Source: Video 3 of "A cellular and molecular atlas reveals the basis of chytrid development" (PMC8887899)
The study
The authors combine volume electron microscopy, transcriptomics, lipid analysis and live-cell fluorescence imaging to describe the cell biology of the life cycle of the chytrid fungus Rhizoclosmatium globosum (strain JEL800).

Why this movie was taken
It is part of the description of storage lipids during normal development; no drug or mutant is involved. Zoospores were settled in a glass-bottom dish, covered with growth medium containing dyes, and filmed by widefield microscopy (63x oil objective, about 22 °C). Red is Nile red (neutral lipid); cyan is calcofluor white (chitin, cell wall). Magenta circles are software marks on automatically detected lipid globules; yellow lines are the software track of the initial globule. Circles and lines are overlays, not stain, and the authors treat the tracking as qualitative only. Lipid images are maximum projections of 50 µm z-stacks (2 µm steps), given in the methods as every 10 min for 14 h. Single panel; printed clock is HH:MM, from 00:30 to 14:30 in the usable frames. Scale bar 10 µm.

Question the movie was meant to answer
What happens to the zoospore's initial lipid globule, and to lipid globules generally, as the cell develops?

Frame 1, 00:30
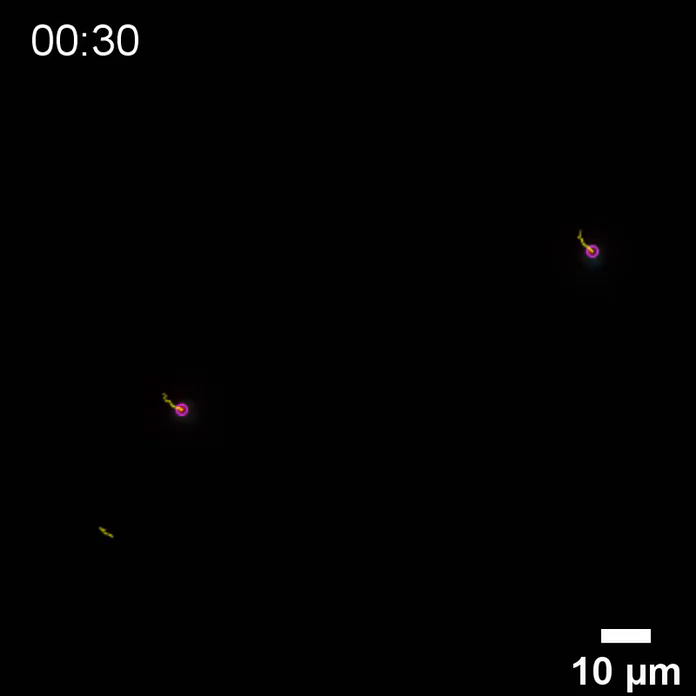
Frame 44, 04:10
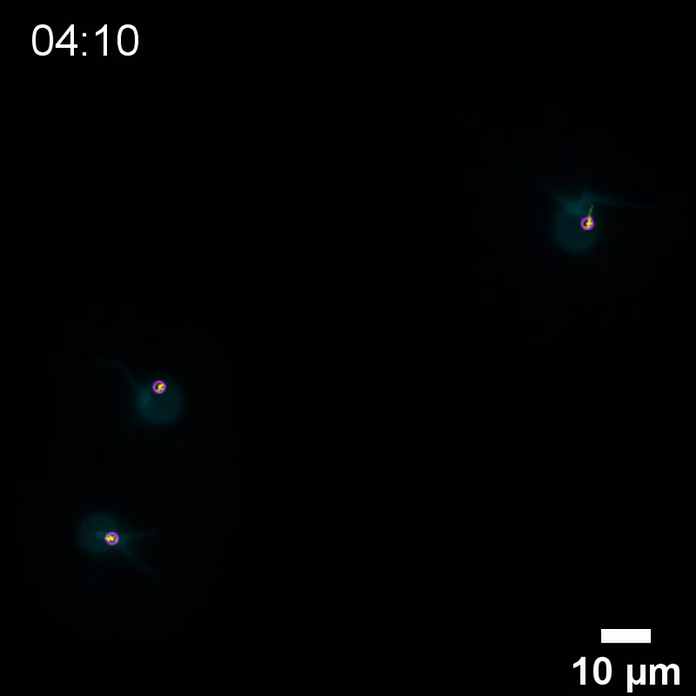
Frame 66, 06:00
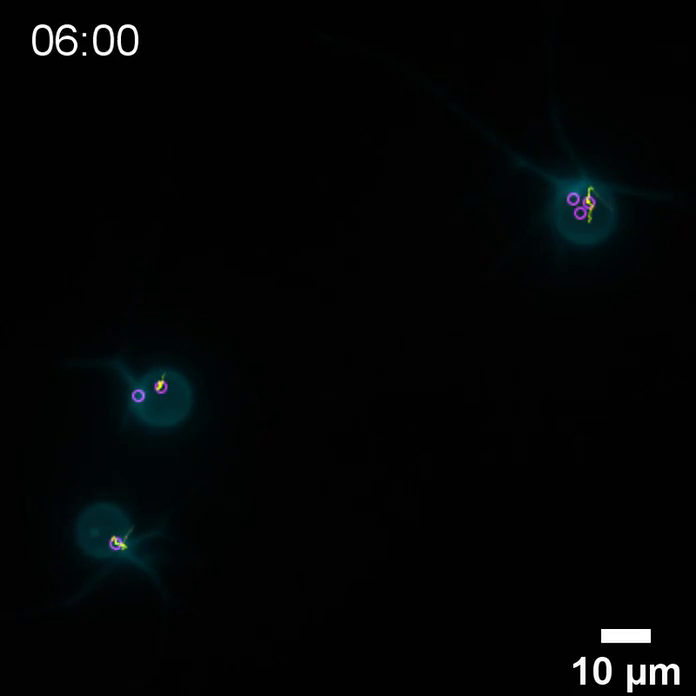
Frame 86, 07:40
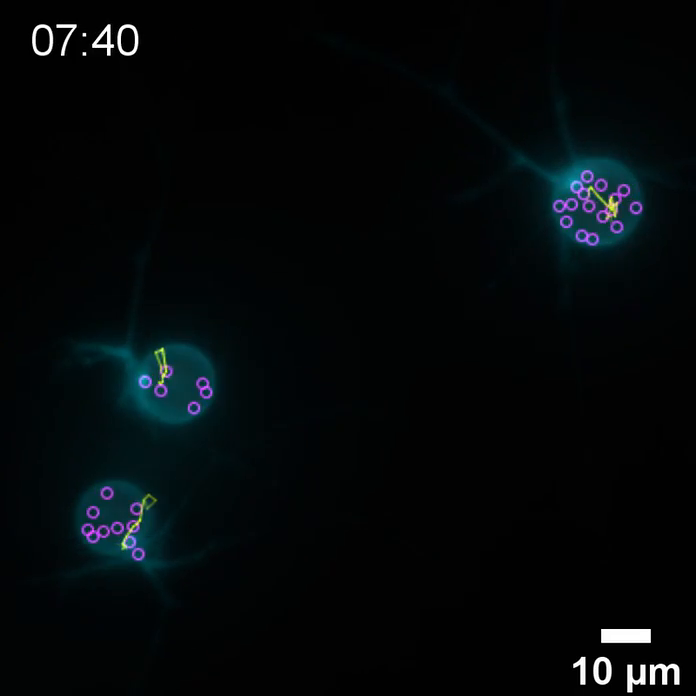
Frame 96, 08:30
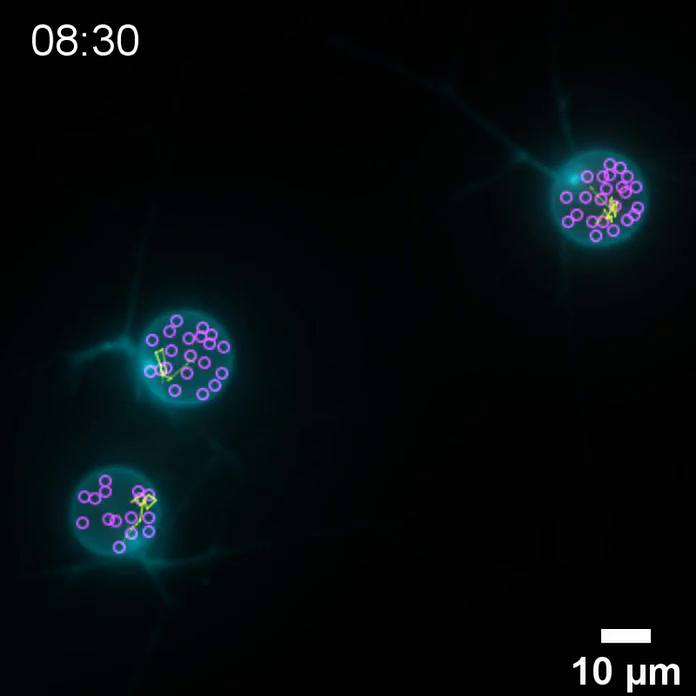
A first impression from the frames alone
The inherited globule's Nile red appears to drop within about an hour of settling, long before the globule is lost. Seen: the lowest cell's globule has a strong Nile red glow and halo when it first appears at 00:50, a weaker halo at 01:20, and almost none by about 01:40–02:10, as calcofluor haze starts. The middle globule also looks redder at 00:30 than later. Near the end, newly seen globules (for example the very bright one near mid-field at 12:30) are redder than those in germlings with chitin haze. Inference: part of the reserve may be spent or released during encystment and first wall building, while one detected globule persists. The circles count globules and would hide this, although it bears directly on the movie's question. Dye equilibration, focus, bleaching and display range are real alternatives.

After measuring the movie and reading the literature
Zoospore fat droplet dims soon after settling
In all three chytrid founder cells filmed, the stained glow around the single fat droplet faded over the first one to two hours while a droplet was still detected, an effect the source paper had already measured and discussed.

The decisive test, integrated Nile red in raw stacks, cannot be run on this annotated movie, and the cause of the dimming is untested here.

When a Rhizoclosmatium zoospore settles it carries one fat globule. The reader noticed that its Nile red glow drops within about an hour although the software keeps marking it. In 3 of 3 founders the pixels agree. Overlays hide the globule, so I measured the surrounding halo. The lowest cell fell from 18.9 at 00:50 to 8.4 at 01:40; the middle from 12.6 at 00:30 to 0.1 at 01:30; the top from 9.8 to 1.9 by 01:40. Half-times after first sight were 31-47 minutes. In the lowest cell red fell by a third while calcofluor hardly rose, and red remains readable under strong calcofluor in a fat-filled thallus. Display black level probably exaggerates the size of the fall.

Late arrivals give a second, weaker test. Of seven tracks that began red, five dimmed from staggered starts and two did not; leaving out a crowded cluster, three of five dimmed. These bodies appeared after more than 11 hours of dye in the dish, which argues against simple dye equilibration, and the two that stayed red argue against bleaching, though their identity is unknown. Measurements also went against the reader: over 223 free circles, core red does not correlate with local calcofluor, one body dimmed with no wall signal, and most of the apparent redness of chitin-poor bodies comes from the two persistent ones. A link to wall building is therefore not supported.

The source paper already reports the effect. Figure 4F shows live settled zoospores losing about half their Nile red signal in two hours while fixed stained zoospores do not. The text gives 49.7% ± 9.8%, a similar single-cell response and an intact globule, and Figure 7 lists neutral lipid degradation at encystment.

The interpretation is partly supported. The authors propose catabolism of neutral lipid, but their Discussion says the signal reflects polarisation of lipid and not breakdown of the globule. Lipid volume is not smaller in germlings and lipid per cell does not fall. Conversion with some oxidation fits better than bulk spending; release has no evidence. Dye movement within the cell is not excluded.

The nearest other paper opened describes a settlement-linked shift away from stored lipid in thraustochytrids. What remains new is only per-cell traces of a published decline.

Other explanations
1. Photobleaching, 5%: fixed control flat (Figure 4F); S1 and S2 keep red for over 2 h of the same imaging, but they are unidentified bodies. 2. Dye re-equilibration after dye was added, 12%: dye went in just before imaging; against it, late bodies, probably new zoospores formed after 11 h in dye, also dim in 5 of 7 tracks. Redistribution of dye within a cell is not excluded. 3. Focus or depth, 10% as main cause: 50 µm projected stacks and 3 of 3 founders argue against; a body moving down could still dim. 4. Display black level and codec: exaggerates the fall (over 80% here, about 50% in the paper) but is not all of it; Figure 4G without overlays looks dimmer at 05:20 than 00:30, by eye only. 5. Shared clock effect, 5%: the lowest founder halves 26-36 min later, low/top ratio rises from 2.5 to 4.8 then varies 2.4-4.4, and late tracks start falling at 12:20, 13:00 and 13:30 while S1 and S2 do not. Founder arrivals before 00:30 are unknown. 6. Tracking mix-ups: real for the late cluster, not for the well-separated founders.

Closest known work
PMC8887899 (opened, the source): same organism, dye and decline, with a fixed control; differs only by giving a population curve and not per-cell traces. What is left as new: per-cell halo traces for 3 founders and 7 late tracks, no new biology. Dalley and Sonneborn 1982 (not opened, known through): glycolipids fall and phospholipids rise in Blastocladiella emersonii zoospore to germling. PMC12221091 (opened): thraustochytrid settlement lowers beta-oxidation and lipid-droplet proteins and cites fewer lipid droplets in the first 4 h; distant lineage, no single-globule trace. PMC9024642 (opened in passages): Nile red of chytrid zoospores across nutrients; no post-settlement decline in the passages read. PMC11821284 (opened in passages): Nile red cytometry of fixed kelp zoospores. PMC5312105 (title and abstract opening only).

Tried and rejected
Founder core intensity: covered by overlay. Late cluster as an independent replicate: identities may mix, so counts are given with and without it. Pooled 'redder where chitin is low': dominated by S1 and S2, no correlation. The 12:30 body: one time point. Cyan or codec as the main cause of the early fall: calcofluor nearly flat, red readable under cyan. Seven searches showed no separate per-cell account in chytrids among the hits. My first report dropped all late arrivals as a test and cited germling cores of 6-16 too generally; a check replaces both.

